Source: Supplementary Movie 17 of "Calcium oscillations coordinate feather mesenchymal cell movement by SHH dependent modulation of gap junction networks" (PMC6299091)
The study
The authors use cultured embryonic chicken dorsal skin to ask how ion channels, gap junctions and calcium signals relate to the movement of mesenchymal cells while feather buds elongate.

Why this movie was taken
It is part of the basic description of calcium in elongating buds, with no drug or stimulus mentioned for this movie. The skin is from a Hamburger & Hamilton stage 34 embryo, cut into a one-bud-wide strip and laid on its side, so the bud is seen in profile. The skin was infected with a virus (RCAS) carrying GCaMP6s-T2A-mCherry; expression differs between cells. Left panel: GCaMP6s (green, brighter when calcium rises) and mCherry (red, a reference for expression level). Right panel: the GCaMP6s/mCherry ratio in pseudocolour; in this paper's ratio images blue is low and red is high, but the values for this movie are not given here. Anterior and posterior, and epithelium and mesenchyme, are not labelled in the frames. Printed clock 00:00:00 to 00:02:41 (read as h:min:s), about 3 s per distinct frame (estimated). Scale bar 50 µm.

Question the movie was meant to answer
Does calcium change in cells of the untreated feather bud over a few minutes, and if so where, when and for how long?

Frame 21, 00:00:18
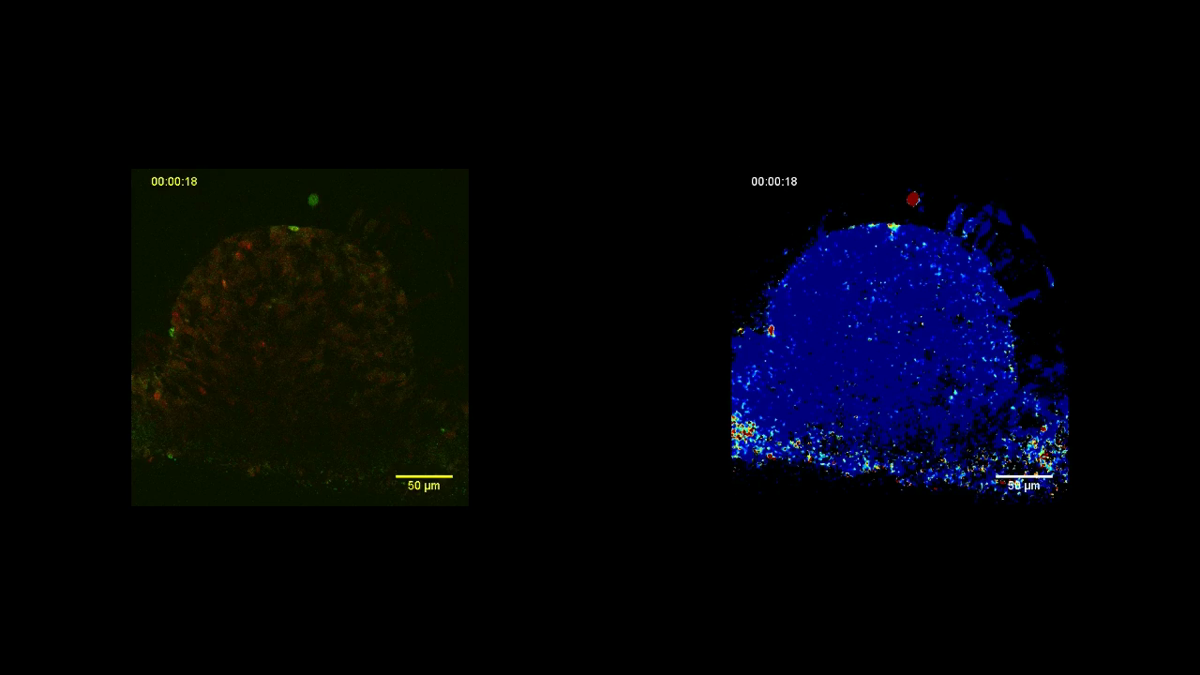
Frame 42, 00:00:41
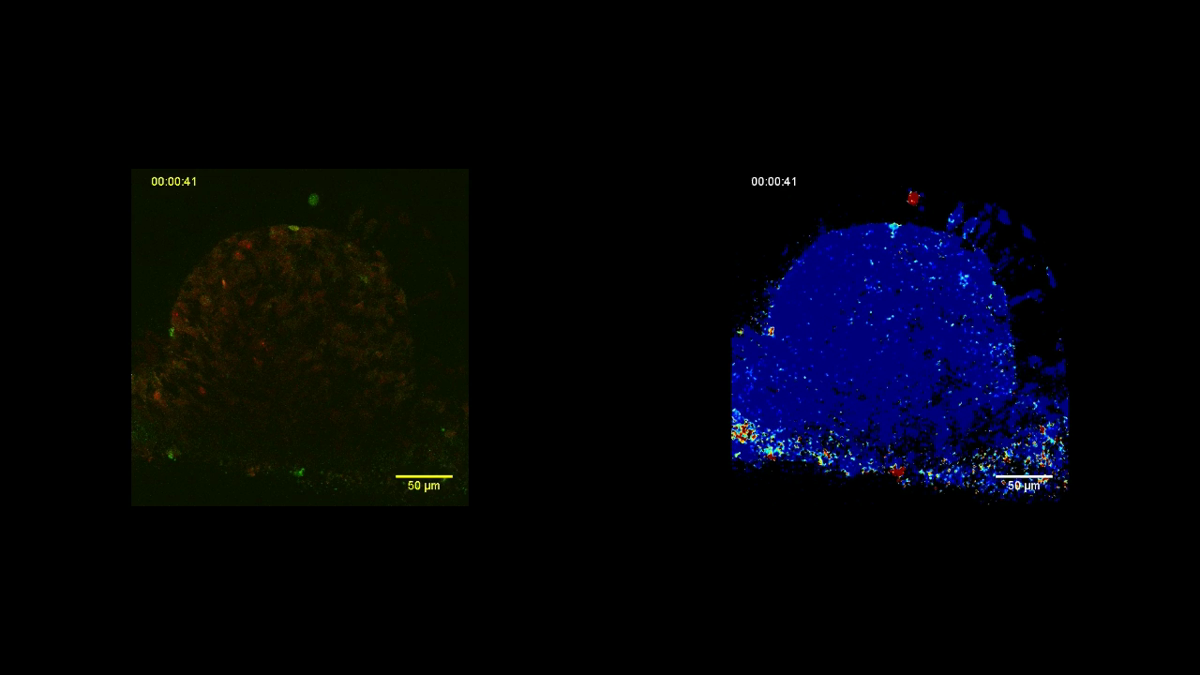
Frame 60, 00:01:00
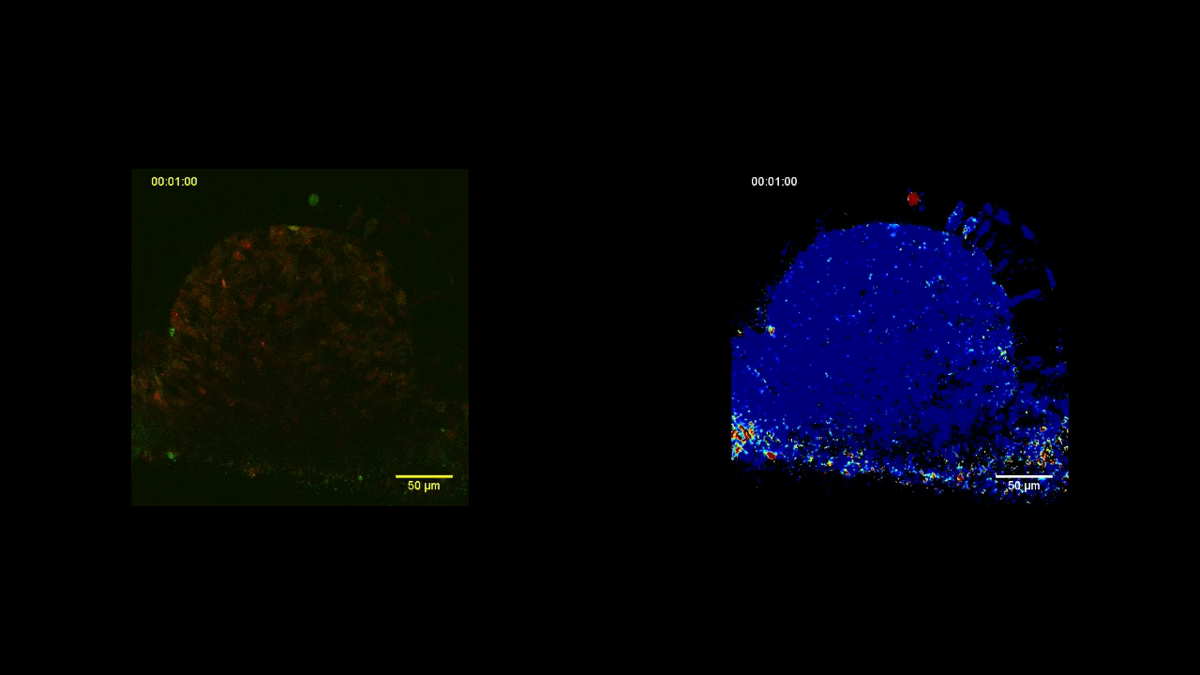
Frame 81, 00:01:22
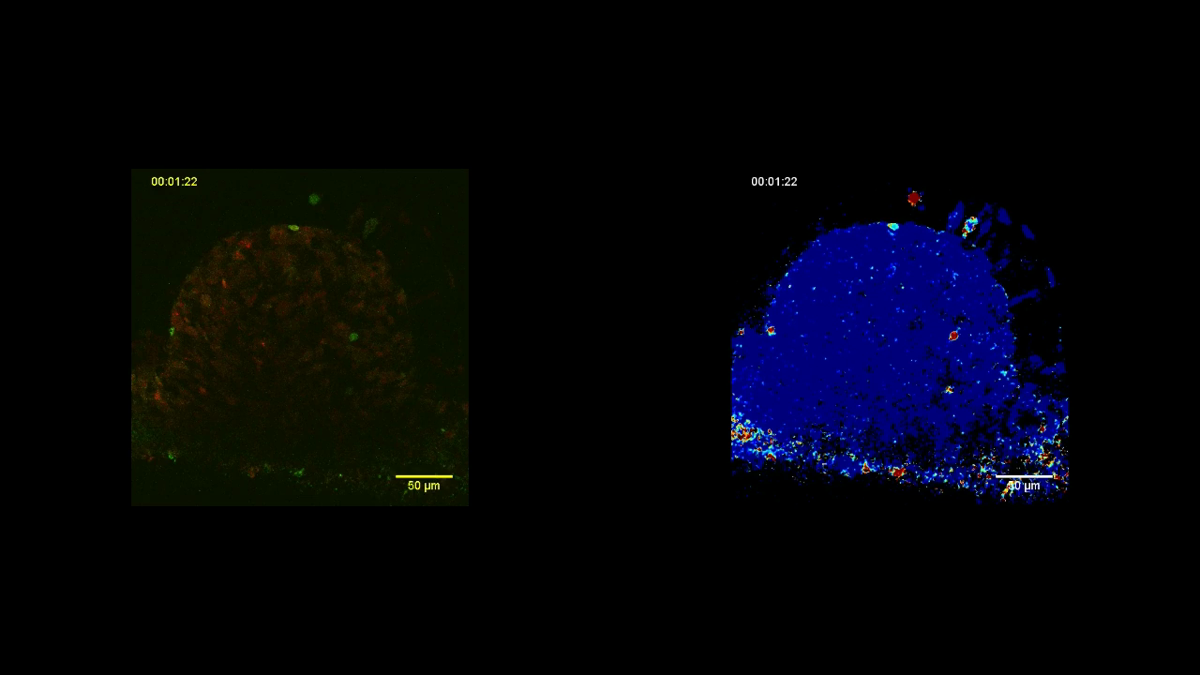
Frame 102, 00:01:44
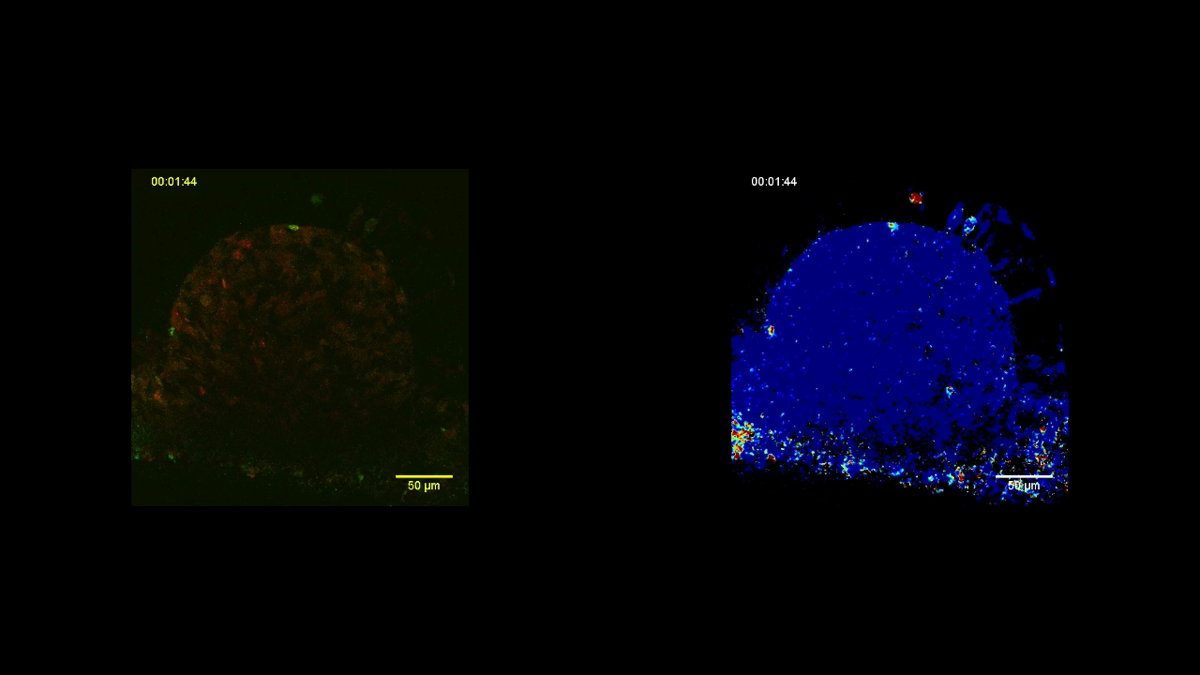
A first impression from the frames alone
Three basal cells appear to take turns for about two cycles, each repeating every 35-40 s. Seen in frames: A is raised near 0:09-0:15, B near 0:25-0:34, C 0:37-0:53, A again 0:50-1:03, B 1:03-1:12, C 1:12-1:28 and A again from 1:25. One site's onset falls close to the end of the previous one, and all three return after about 35-40 s in matching positions. The notes treated these as separate firings, without this order. Inference: weakly coupled oscillators could settle into such a phase order, or a diffusible signal could reset neighbours without a visible front. Three independent oscillators with similar refractory periods could look ordered by chance. The sites are few, the region is dim and the order was picked out afterwards.

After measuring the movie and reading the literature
Three flashing basal spots, order fits chance
Three small spots at the deep edge of a chick feather-bud strip do flash with calcium in the order A-B-C for two turns, but the order breaks afterwards and is no more than expected when three spots are picked from many that flash on their own.

What would settle turn-taking, a long recording with sites fixed in advance plus gap-junction block or ablation, cannot be done with this file. The tests that can be done do not support it.

The deep edge of this feather-bud strip carries a row of small spots that brighten repeatedly in GCaMP6s. All 7 events named in the window at A, B and C are present in raw green at the stated times and distances. They are compact, last several distinct images and return to the same pixels. mCherry changes far less, although at A it co-varies with green (r 0.81), so slight bleed-through or movement is possible.

Until 95 s the onsets run A 8, B 24, C 38, A 50, B 61, C 72, A 89 s. A's first event is weak. Then B misses its turn near 100 s, A stays raised for most of 92-140 s, and C (118 s) fires before B (129 s). The lag score falls from +0.43 to -0.46. Intervals vary from 34 to 68 s, and B's last is 18 s.

Is the early order surprising? Taken alone, its lag score is: P 0.005 in the window and 0.034 over the movie. But the trio was picked from many spots. Corrected for that, P is 0.47 and 0.99. Among 7 clean basal sites, 5 of 35 triples have a run of seven, A-B-C being one; shuffled onsets give at least one such triple 87% of the time, and five or more 23%. My earlier figures of runs of 9 and 11 relied on sites beside or under the scale bar and are withdrawn. In Movie 14 before KCl, 12 of 120 basal triples reach seven, against 8.7 expected (P 0.26). Both movies sit slightly above the shuffle mean, not significantly.

I conclude that spots flashing irregularly at similar intervals, without coordination, suffice (about 80%). Independence is inferred, and weak coupling is not excluded by 161 s.

The source paper already calls these fast, sporadic transients of individual cells, cites this movie and gives a mean duration of about 24 s. Its Supplementary Fig. 8c plots circled ROIs from an H&H 34 strip; I read the full legend but could not display the image. The nearest other paper opened, PMC10874436, reports single-cell firing and gap-junction-dependent tracks in much earlier chick embryos.

What remains is modest: recurrent flashing at the deep edge, traced also in Movies 14 and 2. Cell type, cause and any effect of the cut surface are untested.

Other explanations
1. Weakly coupled oscillators in a phase order (about 10%). For: 12-13 s lags over 7 of 7 events to 95 s; low uncorrected P. Against: B skips a turn and the order is lost; corrected P 0.47 and 0.99. Needs a long recording with gap-junction block or ablation: not available here.
2. A diffusible signal resetting neighbours (about 4%). For: close successive onsets early. Against: the order jumps from B back to C across about 78 µm and no front is seen. Untested by any receptor block.
3. Imaging, codec or display artefact (about 3%). For: dim band, B is 7 px from the scale bar, red co-varies at A (r 0.81). Against: raw-green, compact, multi-image, asynchronous events with a steady flank spot.
4. Motion or debris crossing focus (about 3%). For: the same red co-variation at A. Against: 3 of 3 sites return to the same pixels with much smaller red change; the floating debris spot only fades.

Identity (deep mesenchyme, muscle precursors, cells injured by the cut) cannot be told without a marker; the authors name muscle precursors for deep H&H 35 responses.

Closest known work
PMC6299091 (source; opened, passages read): same movie and same fast transients, called sporadic; no order or interval among cells in the passages read.

PMC10874436 (opened, passages read): chick embryo marginal-zone and area pellucida cells fire single-cell calcium transients at about 5 mHz, with gap-junction-dependent tracks between cells, some non-adjacent. Same: asynchronous firing in chick tissue. Differs: much earlier embryo, slower, and propagation tested with a blocker.

PMC5226819 and PMC4740389 (not opened; search openings only): models of gap-junction-coupled calcium signals and weakly coupled pacemakers; leads only.

Left as new: nothing established. The recurrence of basal-edge flashes is an undescribed detail of the reported sporadic transients, as far as I read.

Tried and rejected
Duplicate frames, scale bar and motion as causes of A, B and C: judged unlikely.

My own first comparison was too favourable to chance: it included sites beside or under the scale bar, and the runs of 9 and 11 came only from triples with such sites. Leaving them out, the longest run is 8, or 7 without the site next to B. The conclusion holds but that evidence is dropped.

Synchrony: site (340,475), about 35 µm from C, fires within about 4 s of C on 3 of 3 events (36, 76, 115 against 38, 72, 118 s); r 0.52, shift P 0.038 among 91 pairs, so not claimed.

Order after 95 s: absent. Untestable here: blocker, ablation, long recording.

